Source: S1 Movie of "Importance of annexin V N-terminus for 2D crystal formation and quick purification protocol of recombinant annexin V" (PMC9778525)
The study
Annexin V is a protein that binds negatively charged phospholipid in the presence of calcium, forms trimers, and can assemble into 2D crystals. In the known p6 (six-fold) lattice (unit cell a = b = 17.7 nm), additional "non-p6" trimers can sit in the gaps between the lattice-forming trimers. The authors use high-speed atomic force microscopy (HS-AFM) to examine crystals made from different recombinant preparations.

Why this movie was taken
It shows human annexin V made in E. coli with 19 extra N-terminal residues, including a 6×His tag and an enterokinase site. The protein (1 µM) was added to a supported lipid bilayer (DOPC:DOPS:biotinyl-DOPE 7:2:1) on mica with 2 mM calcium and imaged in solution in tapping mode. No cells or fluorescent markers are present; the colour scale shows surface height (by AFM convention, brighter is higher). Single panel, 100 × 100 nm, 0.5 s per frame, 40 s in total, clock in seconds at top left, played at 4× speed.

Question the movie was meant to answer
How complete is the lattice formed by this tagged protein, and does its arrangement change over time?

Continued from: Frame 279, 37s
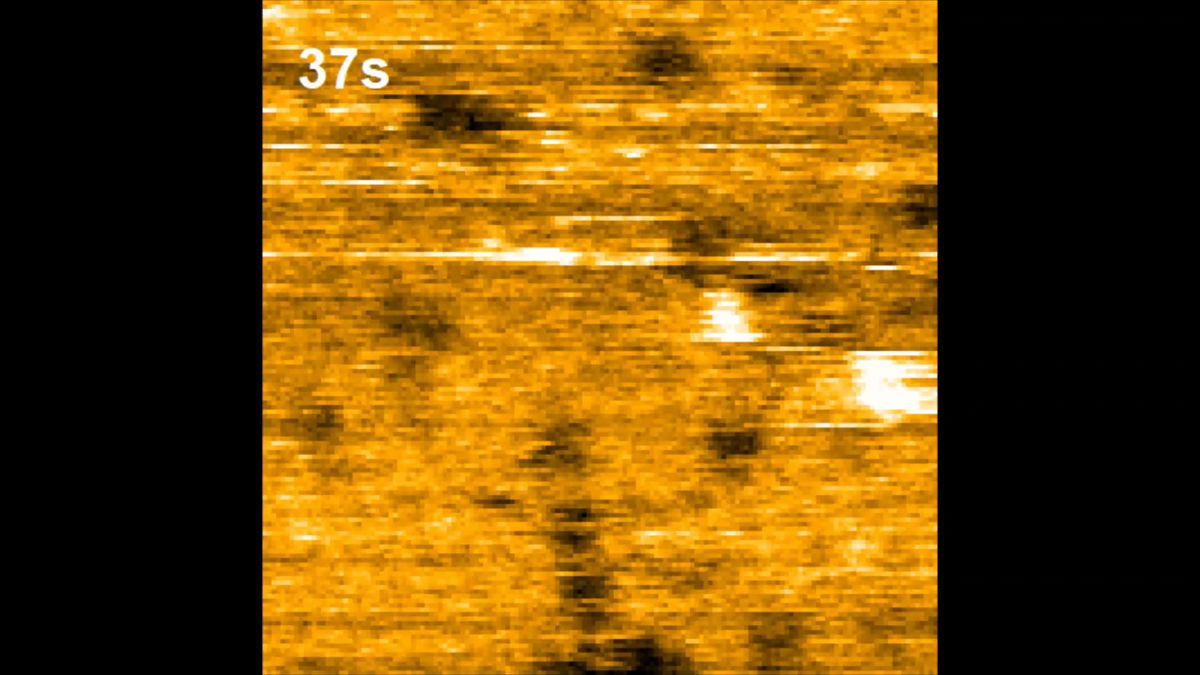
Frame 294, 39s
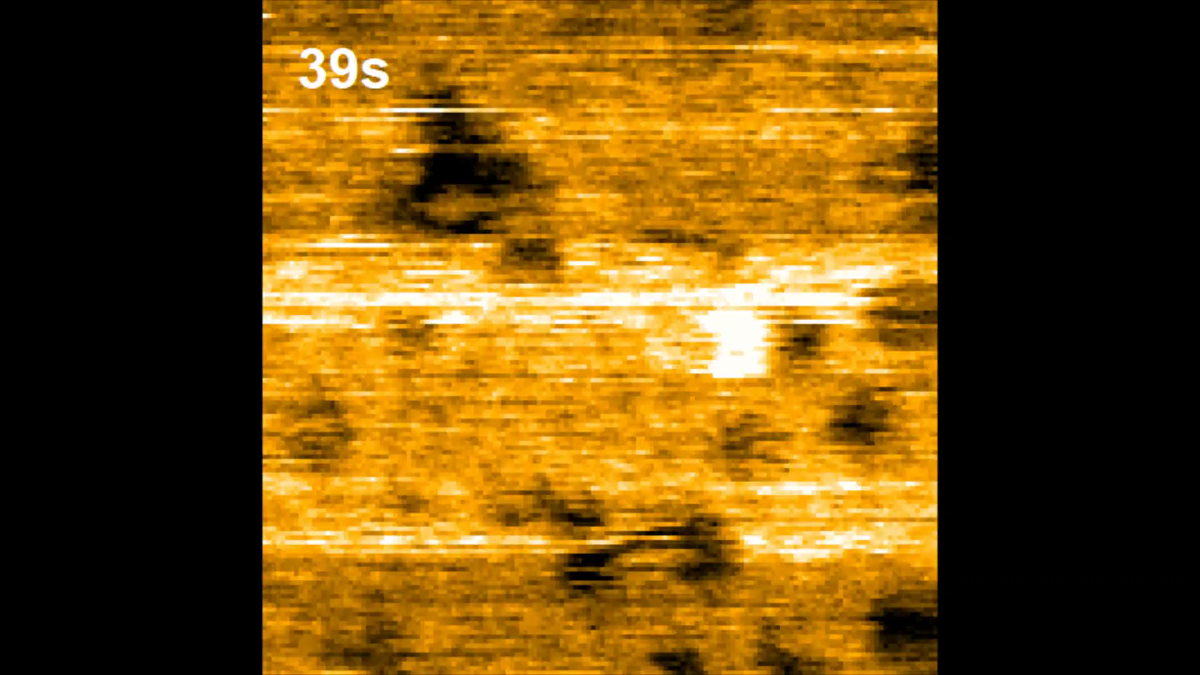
The tagged annexin lattice keeps failing and healing at the same weak spots up to the end. At upper left, the broad gap becomes a thin arch by 38s, then three separate pits by 38.5s, so the missing lattice trimer was probably replaced. By 39s these sites have merged again into a deep void about 20 nm across. A small raised remnant within it could be a displaced or mobile trimer.

Near the bottom, the new void deepens by 37.5s, bends at 38s and lies farther up and right by 38.5s. At 39s an arch links two sites about 18 nm apart around protein that has partly refilled the hole. The vacancy therefore probably moved as lattice trimers slid, although exchange with solution or tip action still fits.

Only one raised patch remains from 37.5s, supporting one mobile particle caught twice. A pit beside its former right-hand position persists, either uncovered or newly emptied. Bright scan bands make shallow pits unreliable.

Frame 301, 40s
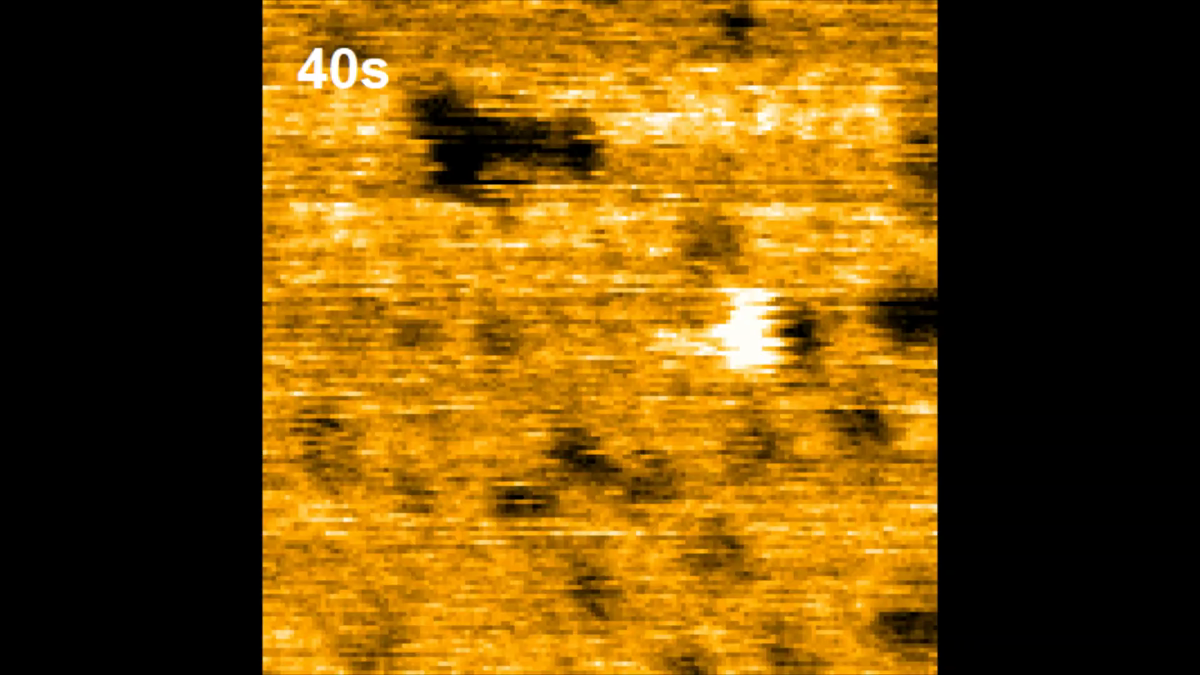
The tagged annexin lattice ends as it began, ordered but incomplete, with trimers still changing place. At upper left, the raised remnant in the void is largely lost by 39.5s, leaving a streak-crossed triangular hole about 20 nm across, so that protein was probably mobile. The pit just below fills as the hole opens fully. By 40s the void reaches nearly 30 nm, with a new lobe about 18 nm from its main body and protein again below, so more than one lattice trimer is probably missing or displaced.

Near the bottom, the arch smears at 39.5s and becomes separate pits by 40s, probably as its missing trimer was replaced. Higher up, a gap now lies 10–12 nm from two six-fold sites, where a lattice trimer belongs, so the vacancy probably moved there.

The raised patch barely moves. Over 40 s the six-fold spacing survives while vacancies keep recurring; the tag may weaken packing, but this movie has no untagged comparison and cannot exclude tip effects.

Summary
Annexin V binds the DOPS-containing bilayer through calcium and forms trimers that link into a six-fold lattice. Each six-fold gap can be empty or hold a loosely kept non-p6 trimer. Here tagged annexin already covered most of the bilayer at 0s. Round pits about 17 nm apart marked probable empty six-fold sites (vacant sites look like this in other AFM work, PMC13088367), and elongated voids probably marked missing lattice trimers.

The framework persisted for 40s, drifting slowly as a whole, while its defects moved, closed and reopened within seconds. The central void had moved by 2.5s. Around 12s and 28s, paired reversals fitted a lattice trimer slipping into a six-fold site and back; at 4s and 30.5s similar slips were followed by refilling instead. At 15s a void joined three six-fold sites, as expected around one missing lattice trimer. Voids larger than one trimer opened around 18.5s, 22.5s and 34.5s, and again by 40s. Raised protein was present from 13s and at times moved. Single hops were never resolved, so sliding, exchange with solution and tip action remain mixed.

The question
The lattice is incomplete, and its arrangement changes throughout. With a 17.7 nm cell, this field should hold about 37 six-fold sites and 74 lattice trimers. On a lattice fitted to the pits, 16–20 of about 35 visible sites are open at 0s and 23s, so about half lack a non-p6 trimer, while roughly 5% of lattice trimers are missing for most of the movie. These depend on a depth cut-off, as trimers are not individually resolved.

The movie answers change over time clearly (0s, 15s, 23s and 40s show different voids) and completeness partly. It shows no clear trend toward filling, and the streaks from 33s obscure shallow pits. The study's movie of untagged protein (S2, same scan size and rate) looks very different: trimers and rings are resolved, nearly every six-fold site is filled, and only a small vacancy is usually seen in its first 35s. That links the tagged preparation to the incomplete lattice, but one movie of each cannot exclude differences in sample or tapping force.

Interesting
1. Empty six-fold sites may let lattice trimers step aside and return, moving vacancies through the crystal. The reversals at 12s and 28s support this; I am moderately sure. Test: image faster, wash out free protein, and compare lattices with filled sites.

2. One weak spot recurs in the crystal. With drift removed, the same lattice-trimer position at upper left is vacant for most of 6s to 16s, again at 20–23s, and briefly at 33.5–34.5s; adjacent positions fail at 25–27s and 36–40s. Empty six-fold sites on either side may leave that trimer poorly held, or there may be a DOPS-poor patch or a local fault. I am fairly confident of the recurrence, not of the cause. Test: follow defects in lattice coordinates over wider fields, and vary the DOPS fraction.

3. Raised protein wanders close to changing vacancies, especially from 20s to 31s. It could be displaced annexin able to refill holes, protein held by tag contacts, or an aggregate pushed by the tip. I am confident it moves, but not of its identity, and no transfer was seen. Test: measure its height, vary the tapping force, and remove the tag with enterokinase.

